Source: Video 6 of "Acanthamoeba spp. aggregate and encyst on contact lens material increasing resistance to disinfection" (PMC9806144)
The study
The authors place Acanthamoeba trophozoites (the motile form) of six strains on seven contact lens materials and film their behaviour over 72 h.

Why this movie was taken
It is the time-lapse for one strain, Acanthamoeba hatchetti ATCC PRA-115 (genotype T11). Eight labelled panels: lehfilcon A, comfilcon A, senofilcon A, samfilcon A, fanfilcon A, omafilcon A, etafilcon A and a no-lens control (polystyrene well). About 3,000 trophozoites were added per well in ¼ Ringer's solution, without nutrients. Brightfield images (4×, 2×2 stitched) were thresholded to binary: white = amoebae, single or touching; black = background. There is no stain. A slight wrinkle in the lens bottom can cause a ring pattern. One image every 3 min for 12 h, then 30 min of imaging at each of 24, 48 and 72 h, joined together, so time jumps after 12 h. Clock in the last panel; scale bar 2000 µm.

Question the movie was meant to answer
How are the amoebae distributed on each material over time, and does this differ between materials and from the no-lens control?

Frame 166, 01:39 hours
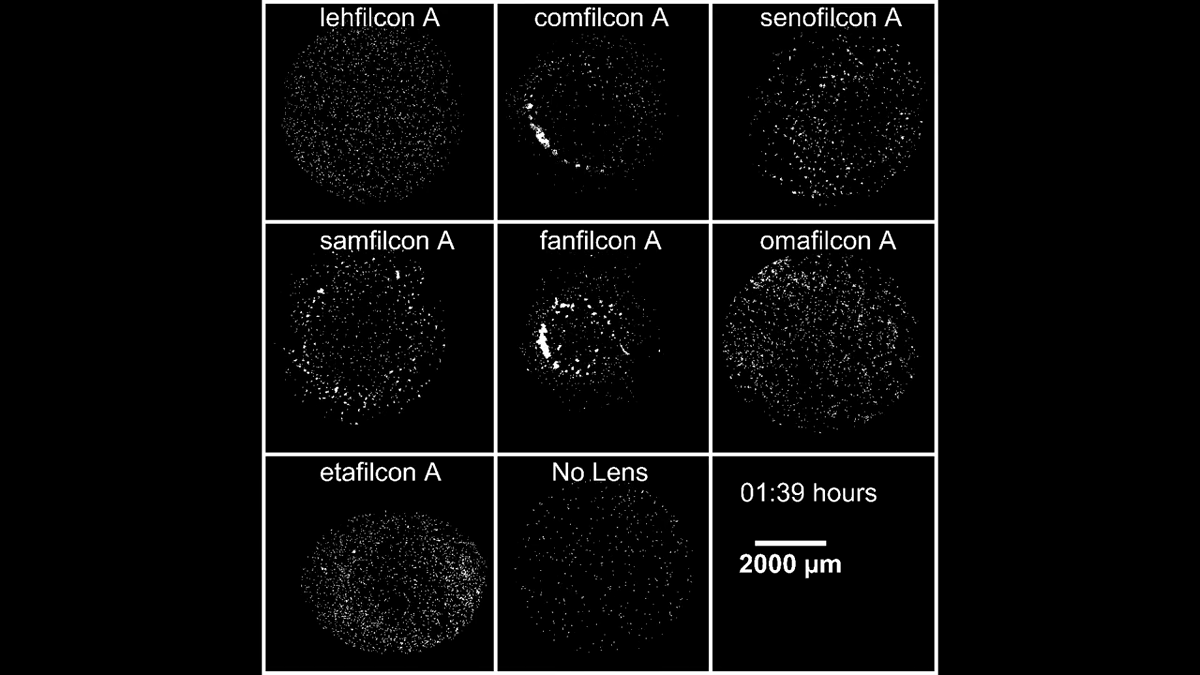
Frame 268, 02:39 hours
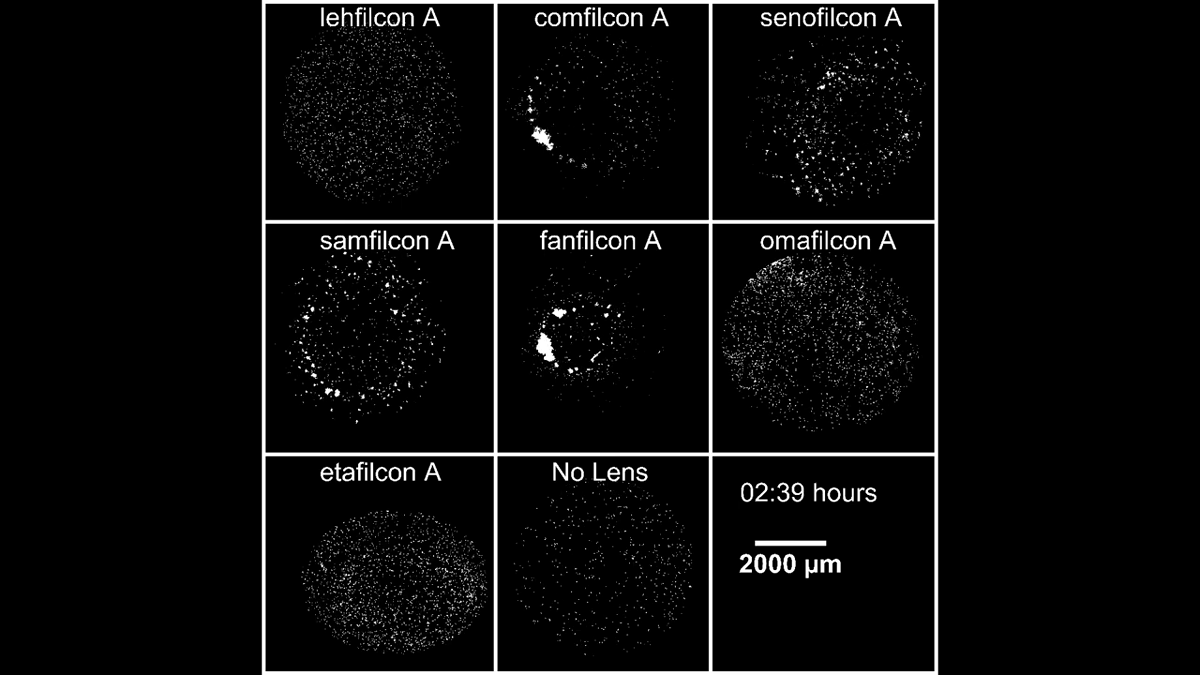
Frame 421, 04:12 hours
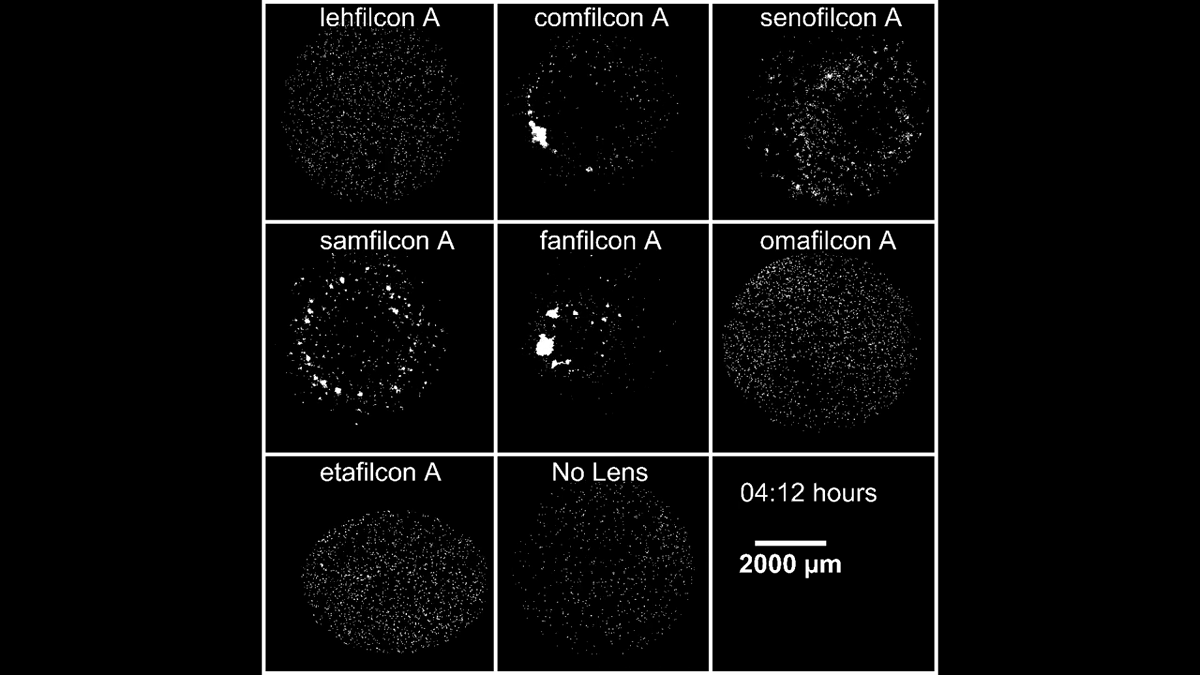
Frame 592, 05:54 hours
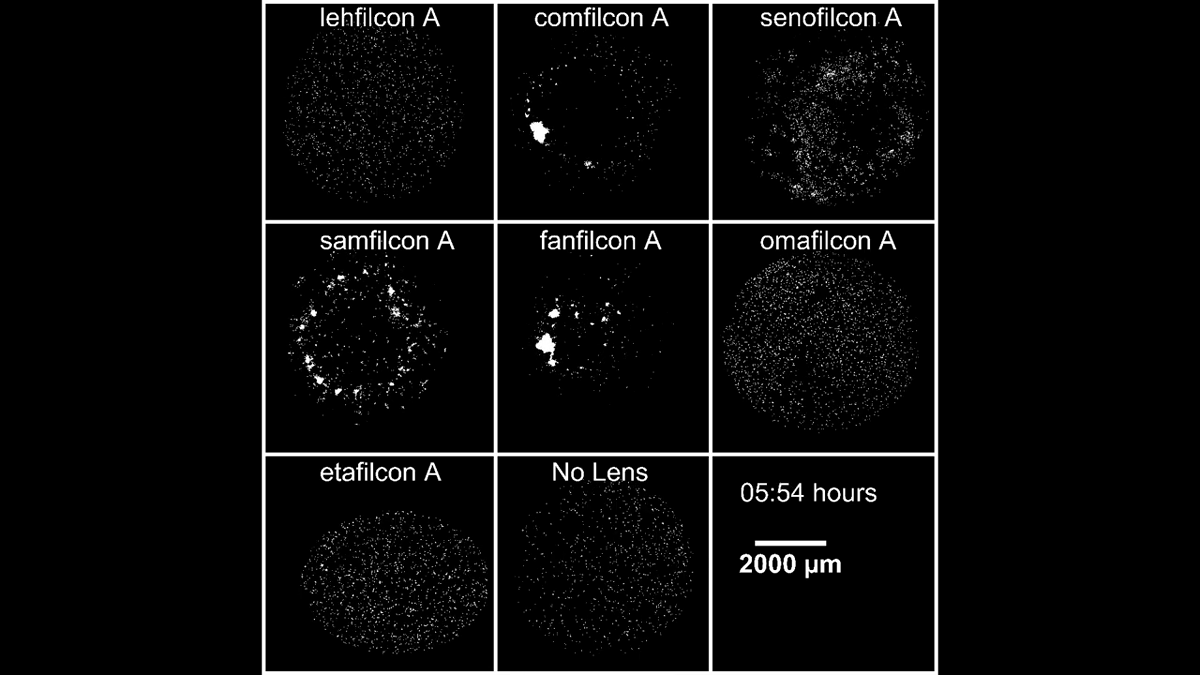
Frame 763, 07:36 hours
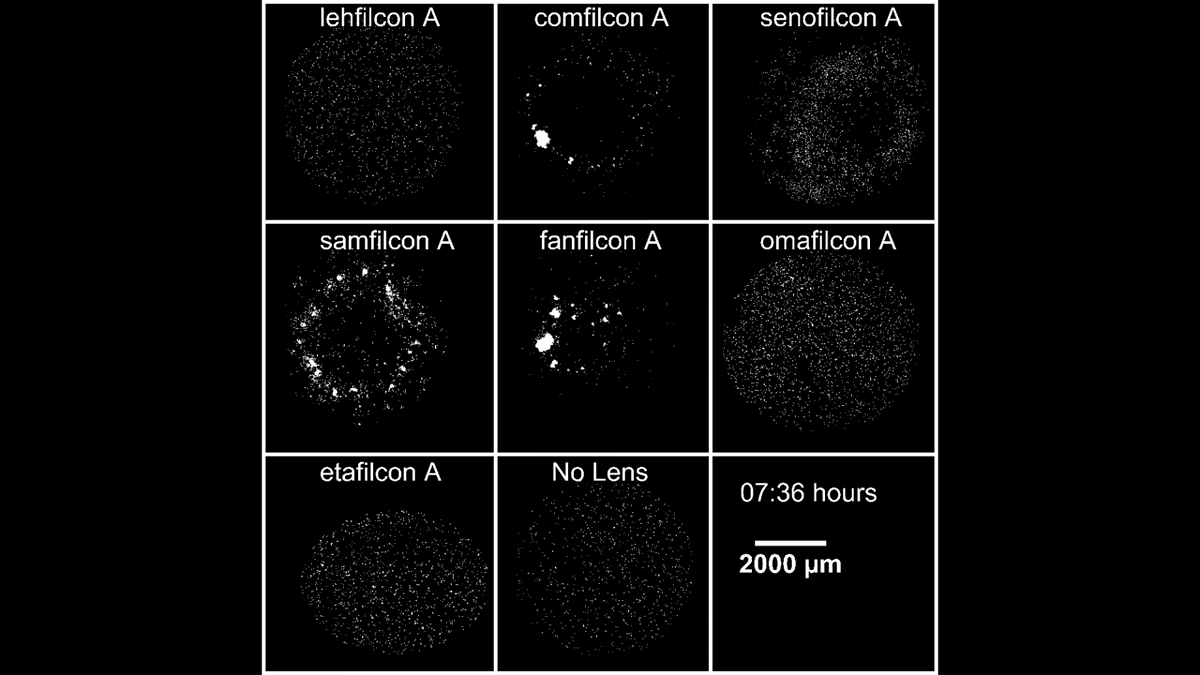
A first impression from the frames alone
Amoebae clump, disperse and clump again around much the same ring over 72 h. Seen: peripheral clumps coarsen by 02:39-04:12, fray from about 06:27, and form a loose cloud of mostly separate cells at 24 h. Many small groups are present at 48 h and compact clumps on a nearly empty-centred ring at 72 h, including along the upper side that had frayed to haze. Known: Acanthamoeba adhesion molecules and encystment state change under starvation. Inference: cohesion is switchable, or clumped cells dispersed and then re-met at a location set by lens shape. Aggregation is therefore not a one-way endpoint, and a single 24 h sample would class this lens as non-clumping. Filming gaps hide the switch, and disturbance between sessions could contribute.

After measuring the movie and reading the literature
Starving amoebae clump, scatter, then clump again
In one well, starving Acanthamoeba on a contact lens gathered into clumps along a ring within about four hours, loosened into separate cells by 24 hours and were clumped on the same ring again at 72 hours, but the second clumping was never filmed as it happened and its cause is untested.

Acanthamoeba placed on a lens without food often gather into clumps. The question is whether clumping on samfilcon A reverses and then returns.

First, what went against it. The full cycle is in 1 of 42 lens panels over six movies. Five panels clumped and then dispersed almost completely; 1 of the 5 clumped again. The paper's six-well mean shows the loosening but no fall in count at 72 h. The second clumping took place in unfilmed gaps; within the 48 h and 72 h sessions clumping hardly changes. Adhesion and encystment were not measured.

In this one well the pattern is real. The share of white area in compact clumps climbs from 0.01 at 0.9 h to 0.32 at 6.5 h, falls to 0.13 by 12 h and 0.04 at 24 h, and is 0.07 at 48 h and 0.27 at 72 h, with the same clumped, dispersed, clumped order at three thresholds. Object number mirrors it: 174, 365, about 410, about 190. The ring radius stays near 57 px. The 72 h picture matches this lens better than nine other ring panels and is no copy of an early frame. The same ring is supported; return to the same sites is not.

The loosening from 6.5 to 12 h was filmed without interruption. For the re-clumping, active gathering is my preferred account at about 55%. Sliding into the fold when the plate was moved stays open at about 30%: panels shift between sessions and free cells slow by 72 h. Against sliding, fanfilcon and comfilcon on the same plate loosened over the same gaps, and clumps lie all round the ring. 'Switchable cohesion' is untested.

The source paper has half of it: ATCC 50703 aggregates early and deaggregates on several lenses. Figure 5B prints this well at 6, 12 and 72 h without comment. That match also exposes a probable caption swap: Video 6 is captioned PRA-115 but fits the 50703 figure and counts, and Video 5 fits PRA-115. The strain is probably A. lenticulata, T5, which encysts little on plates but slows after 24 h.

The nearest work beyond the source is tupanvirus-infected A. castellanii, whose bunches reform after mechanical break-up. I found no report of an unforced cycle in uninfected cells. What is left as new is a second clumping in one well.

Decisive next step: the other five replicate wells and raw brightfield at 24-72 h, then filming the gaps without moving the plate.

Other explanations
1. Passive re-gathering: moving the plate between sessions slid loose cells into the fold. For: panels shift between sessions, the 48 to 72 h match is best at -15 deg, the samfilcon clump in Video 5 moves from left to top at 48 h, and clumping is nearly flat within late sessions. Against: the 12-24 h gap ended dispersed; on the same plate fanfilcon (0.49 at 24 h to 0.16 at 72 h) and comfilcon (0.64 to 0.49) loosened over the same gaps; clumps lie all round the ring. Senofilcon and omafilcon staying dispersed is weak evidence, because they hardly clumped earlier (peaks 0.04 and 0.01). About 30%.
2. Focus or threshold change between sessions (the paper says focal plane alters size). For: at threshold 160 area doubles from 24 to 48 h. Against: at 72 h object number halves and area falls, at all three thresholds. May inflate 48 h; unlikely to make 72 h. About 5%.
3. Wrong clip or other well at 72 h: no copy found, other lenses match worse. About 3%.
4. Loss of dispersed cells exposing clumps that were already there. For: area falls 48-72 h. Against: compact clumps nearly absent at 24 h. Raw brightfield not available, so open. About 7%.
Strain label: Video 6 is captioned PRA-115, but Figure 5B (ATCC 50703) shows this movie in its seven lens panels, while Figure 5C (PRA-115) shows Video 5 (matched by eye). Counts in Figure 3I and 3K agree with that swap, as does the text on 50703. The captions are very probably swapped, so the strain is probably A. lenticulata ATCC 50703 (T5). About 95%.

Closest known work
Nearest: PMC9806144 (source, opened): same well in Figure 5B; reports aggregation then deaggregation. Left as new: only the second clumping, in 1 well, which it prints but does not describe in the passages read.
PMC6336878 (opened at selected passages): tupanvirus-infected A. castellanii bunches re-aggregate within 30 min of mechanical break-up while alive; linked to a mannose receptor. Same: clumps can reform. Differs: virus-induced, forced break-up, minutes not days.
PMC12626805 (opened at selected passages): T5 (50703) motility and under 20% encystment; aggregation did not come up.
PMC7966940 (abstract only): virus-induced bunches blocked by galactose.
Searches for unforced dispersal then re-clumping in uninfected Acanthamoeba found none; titles and abstracts only.

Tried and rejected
Weighted-mean object size: dense haze merges into false large objects (22 in one 24 h frame), replaced by opening survival. Copy test negative with working controls. Other-lens test: rejected. Single-threshold artefact: rejected. Return to the first clump sites: not supported beyond the same ring. Repeat in other wells: none. Frame correlation as a motility test: confounded by clumps and haze, shows change only. Senofilcon and omafilcon as handling controls: withdrawn as weak; fanfilcon and comfilcon used instead.

